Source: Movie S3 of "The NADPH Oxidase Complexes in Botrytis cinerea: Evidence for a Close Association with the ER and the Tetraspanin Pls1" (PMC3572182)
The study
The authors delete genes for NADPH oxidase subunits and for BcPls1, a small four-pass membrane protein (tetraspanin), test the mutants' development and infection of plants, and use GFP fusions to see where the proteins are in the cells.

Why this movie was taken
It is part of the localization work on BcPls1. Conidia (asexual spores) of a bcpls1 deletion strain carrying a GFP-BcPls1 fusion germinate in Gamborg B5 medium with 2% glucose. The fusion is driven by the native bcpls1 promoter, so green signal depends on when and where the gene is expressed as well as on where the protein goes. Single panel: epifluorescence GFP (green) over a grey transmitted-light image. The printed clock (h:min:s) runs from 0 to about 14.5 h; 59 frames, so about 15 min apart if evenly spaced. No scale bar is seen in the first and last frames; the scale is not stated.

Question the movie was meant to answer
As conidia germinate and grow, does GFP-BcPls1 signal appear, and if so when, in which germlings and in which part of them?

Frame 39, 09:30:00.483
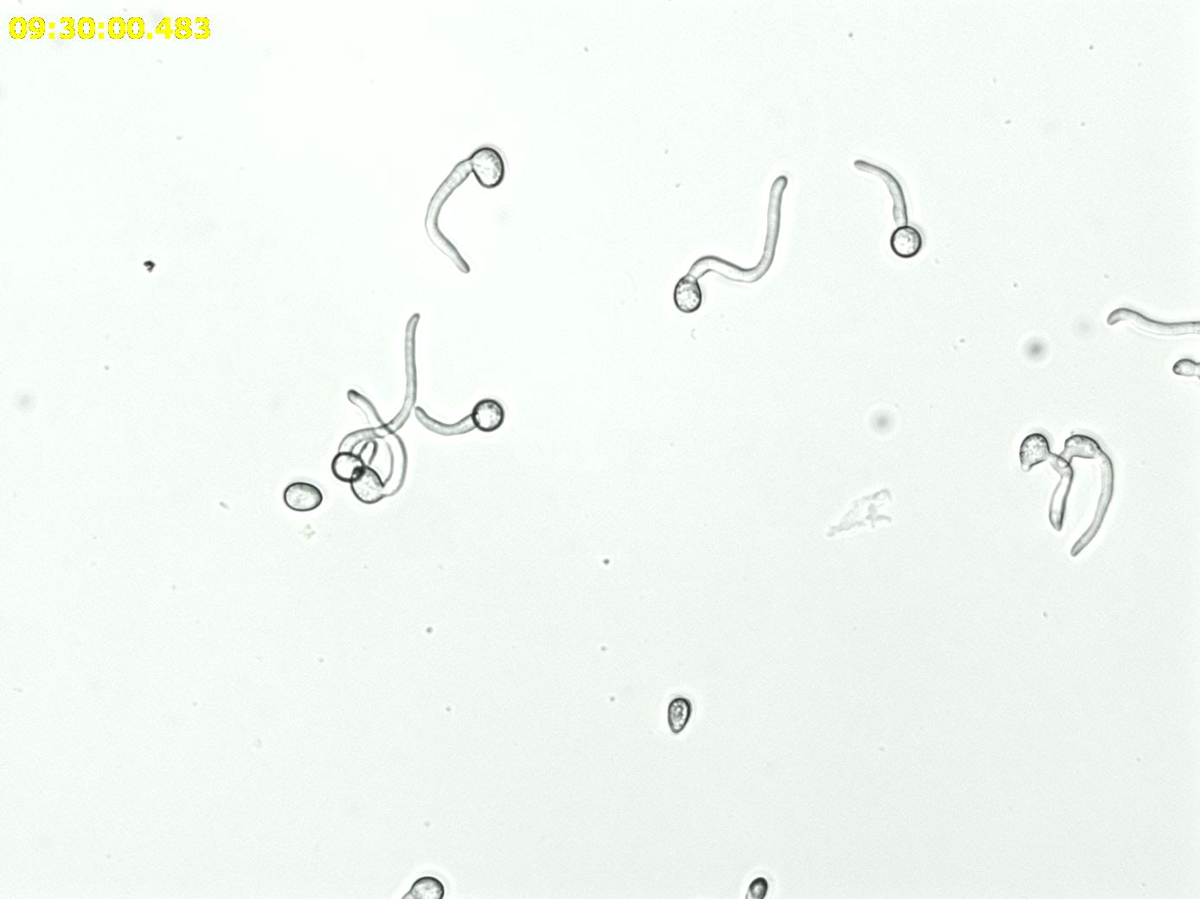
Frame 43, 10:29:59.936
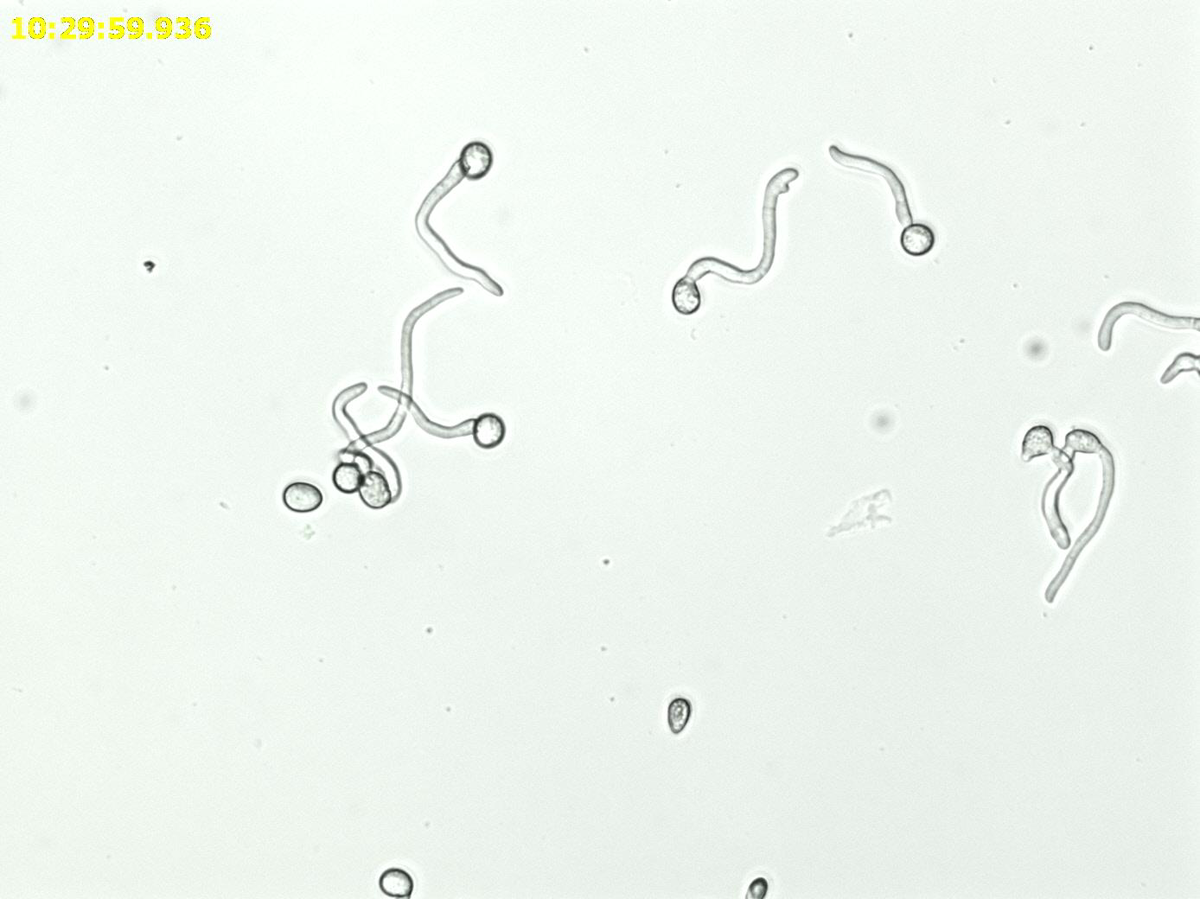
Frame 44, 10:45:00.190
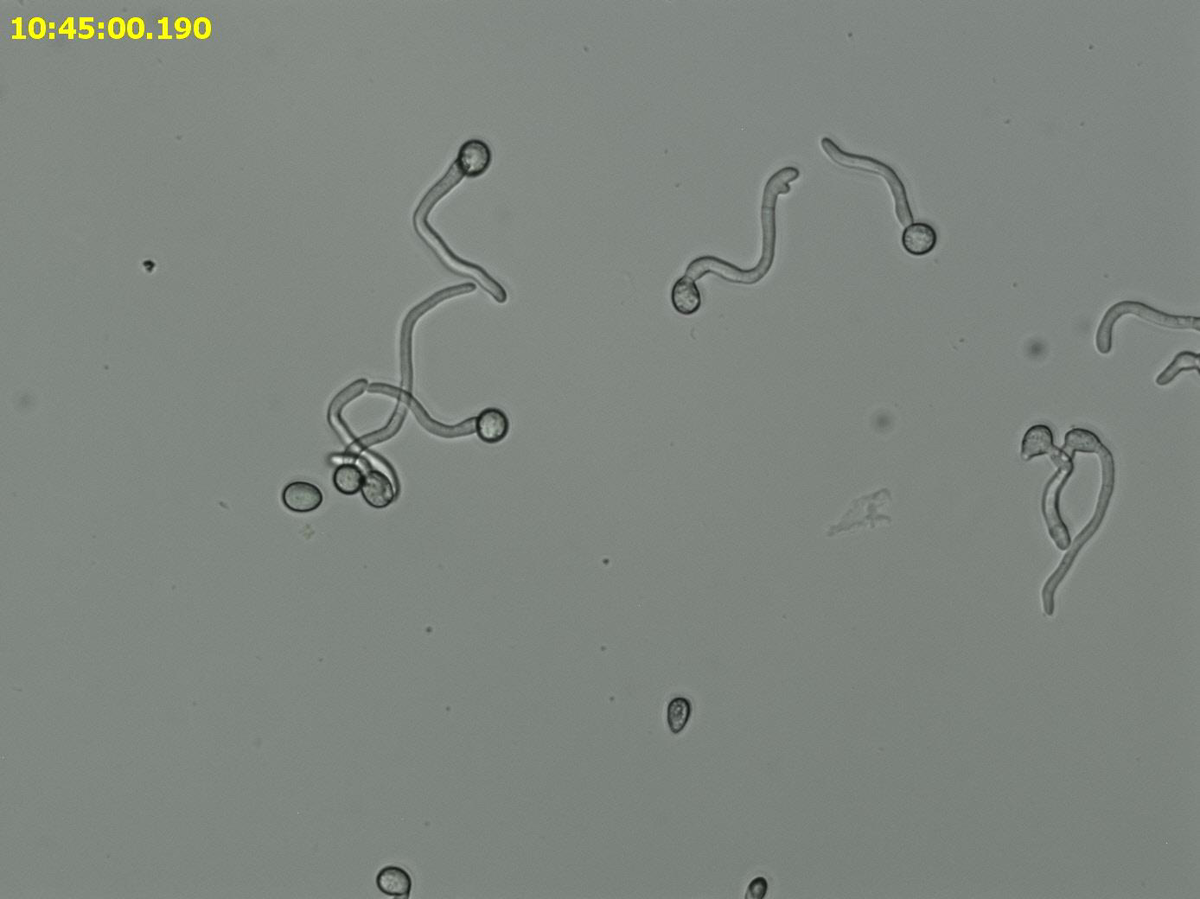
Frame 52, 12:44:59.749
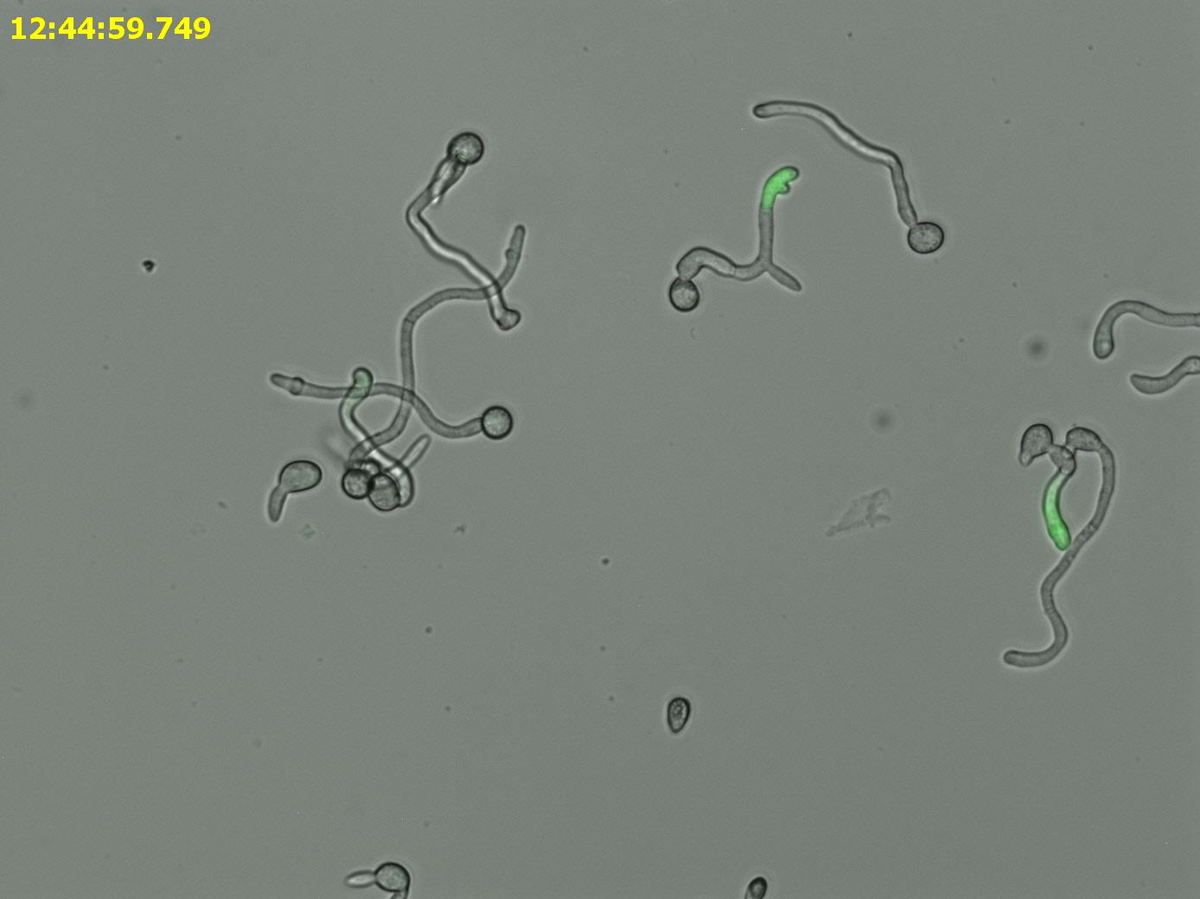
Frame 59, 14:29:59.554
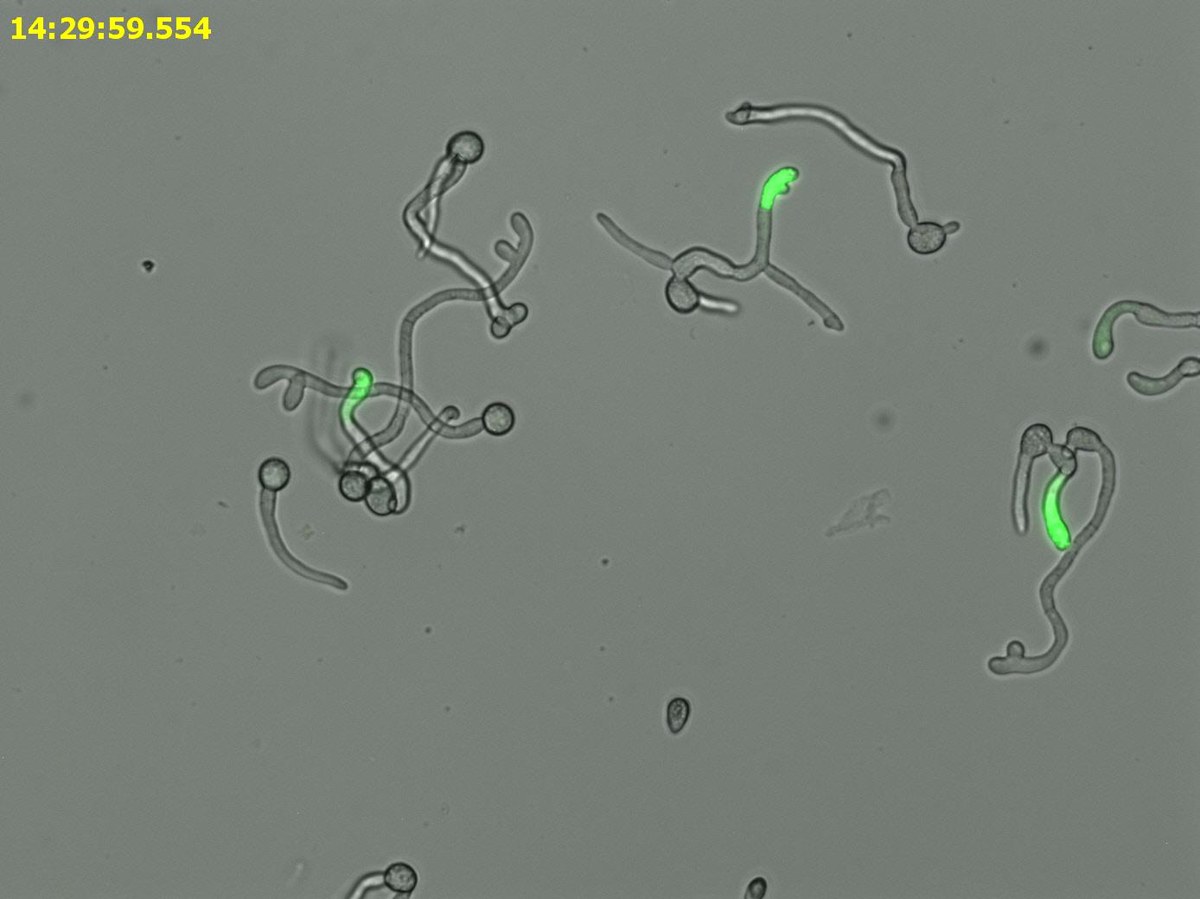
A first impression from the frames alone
Nearly every primary tip stops, but only those that stopped early accumulate GFP-BcPls1. Seen: the lobed tip, distant short tube, hooked tip and right-edge curved tip have all stopped or nearly stopped between about 09:45 and 11:30, and these are the tips that become positive (about 11:15, 11:15, 12:15 and 12:45-13:00). The other primary tips stop or nearly stop later, at about 12:00-13:15. This includes the late starter, the distant longer tube and the pair's long tube, and all of these are still dark at 14:30. This extends and partly corrects my notes, where dark tubes were mostly described as still extending. Inference: there may be a time window or germling state in which an arrested apex is competent to express BcPls1. A delay of 1-2.5 h after arrest would also explain most of the dark tips, because the movie ends within that lag. The large conidium's tip, stopped and lobed for about 2.5 h, is the strongest exception to a simple delay.

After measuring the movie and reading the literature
Tips slow first, and some later light up
In one field of grey mould germlings, all five of the ten tracked tube tips that made the tagged membrane protein Pls1 had slowed before they turned green, but whether only early-stopping tips can do so is undecided, because the answer changes with how stopping is defined and the movie ends soon after most of the dark tips stopped.

The deciding tests could not be run: there is no longer movie, no second BcPls1 movie, and no promoter reporter. One test I could run came out partly against my first reading, so I start there.

Germ tubes of Botrytis cinerea extend, slow, often thicken or lobe, and some tip compartments then turn green. The question was whether only early-stopping tips do so. I tracked ten primary tubes in one field. Five lit and five stayed dark. With every tip timed by its first slowing, the five earliest are exactly the five that lit, and the difference survives correction for waiting time (P 0.008-0.04, approximate). With every tip timed by its final stop, the split is 4 of 5 against 1 of 5 and is not significant (P 0.22-0.37). My earlier comparison mixed the two definitions.

What is seen in all cases is the order: slowing precedes green in 5 of 5 lit tips. The lobed, short, curved and hooked tips slowed for good at 9.75, 10.0, 10.25 and 11.5 h and turned green at 11.25, 11.25, 12.75 and 12.0-12.25 h. In the lobed tube the signal falls sharply at a septum, with a weak late signal behind it.

The fifth tip is new to this observation. The lower right-edge tube slowed at about 11.5 h, grew again, stopped at about 13.0-13.25 h and became dimly green at 14:15-14:30. Tube-free boxes near it and near brighter tips show no such rise, so it is not glare, but it rests on two frames. Whether it counts as early or late is what moves the statistics.

Of the dark tips, four had been followed for only 1.25-1.75 h after slowing. The large conidium's tip was dark for 2.25-3.0 h, longer than four of five lit lags, but kept budding lobes. The upper right tube was still creeping until about 14 h, and the last conidium to germinate never stopped.

Shape alone does not decide it, nor does germination age alone. Over-bright frames 24 and 27-43 could hide weak early signal.

The paper's legend already reports apical GFP with 'thickening and growth arrest', in 'some hyphae', and Figure 8 shows the septum limit. Left as new are the per-tip lag of about 0.5-3 h, onset at 11:15, and slowed tips that are dark at the end. A delay cut off by the end of the movie (50%) is slightly favoured over a competence window (38%). Cause is untested.

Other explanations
1. Competence window or germling state: only tips that slow early, or in certain germlings, express BcPls1. About 38%. For: the perfect 5/5 v 0/5 split by first slowing (P 0.008-0.04); both right-edge tubes lit; the paper says only 'some hyphae'. Against: by final stop the lower right tip lit late and P is 0.22-0.37; four dark tips were followed for at most 1.75 h.
2. Age since germination. About 7%. Against: the pair's long tube germinated at about 4.75 h like the lobed one but is dark; the distant long tube emerged about 6.0 h, about when the lit hooked tube did, and is dark. A check's table wrongly lists 5.25 h for it. For: the latest germinators are all dark.
3. Lobing alone triggers it. About 3%. Against: lobed or budding dark tips (large, nearest, pair's long) and an unlobed lit one (curved).
4. Artefact (focus, gain, autofluorescence). About 2% for the four bright tips: signal rises steadily to a strong plateau and falls from 81 to 16 within 6 px at a septum. Higher for the dim fifth, though glare is excluded. Green below about 1-2 grey levels would be lost to compression, so 'dark' means below that.

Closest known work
Nearest opened: PMC3572182 (source; same strain and movie). Same: apical, septum-limited GFP with thickening and growth arrest, in some hyphae. Left as new: per-tip timing (green follows slowing in 5 of 5 lit tips, lag about 0.5-3 h), onset at 11:15 rather than 12 h, and 5 of 10 tracked tips that slowed yet were dark at the end.
PMC10359353 (opened, passages): BcPLS1-YFP on appressorial membranes at infection sites; no time course of arrest in the passages read.
PMC2278132 (opened, passages): Pls1 needed for appressorium-mediated penetration; Magnaporthe PLS1 mRNA in all tissues tested.
Gourgues 2004 and Clergeot 2001 known only as cited there; not opened. PMC3485016 and PMC6637910: abstracts only. Searches found no per-tip arrest-to-signal timing for BcPls1.

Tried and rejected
My first conclusion, that early and late arresters do not differ once waiting time is counted, was rejected as too strong: a check mixed definitions (lower right at first slowing, hooked at final stop). Applying one definition to all ten tips gave P 0.008-0.04 for first slowing and 0.22-0.37 for final stop. A check's naive P of 0.0 is void (missing arrest time for the upper right tip). Glare as the source of the fifth positive was tested and rejected. Automatic tracking failed for the short tube, so it and the hooked and lower right tips were hand-read. The raw 3 px threshold gave an impossible 14.75 h for two tips through jitter. Fixed single lags of 1.0-2.5 h mostly fail. Movies S1 and S2 are another fusion.

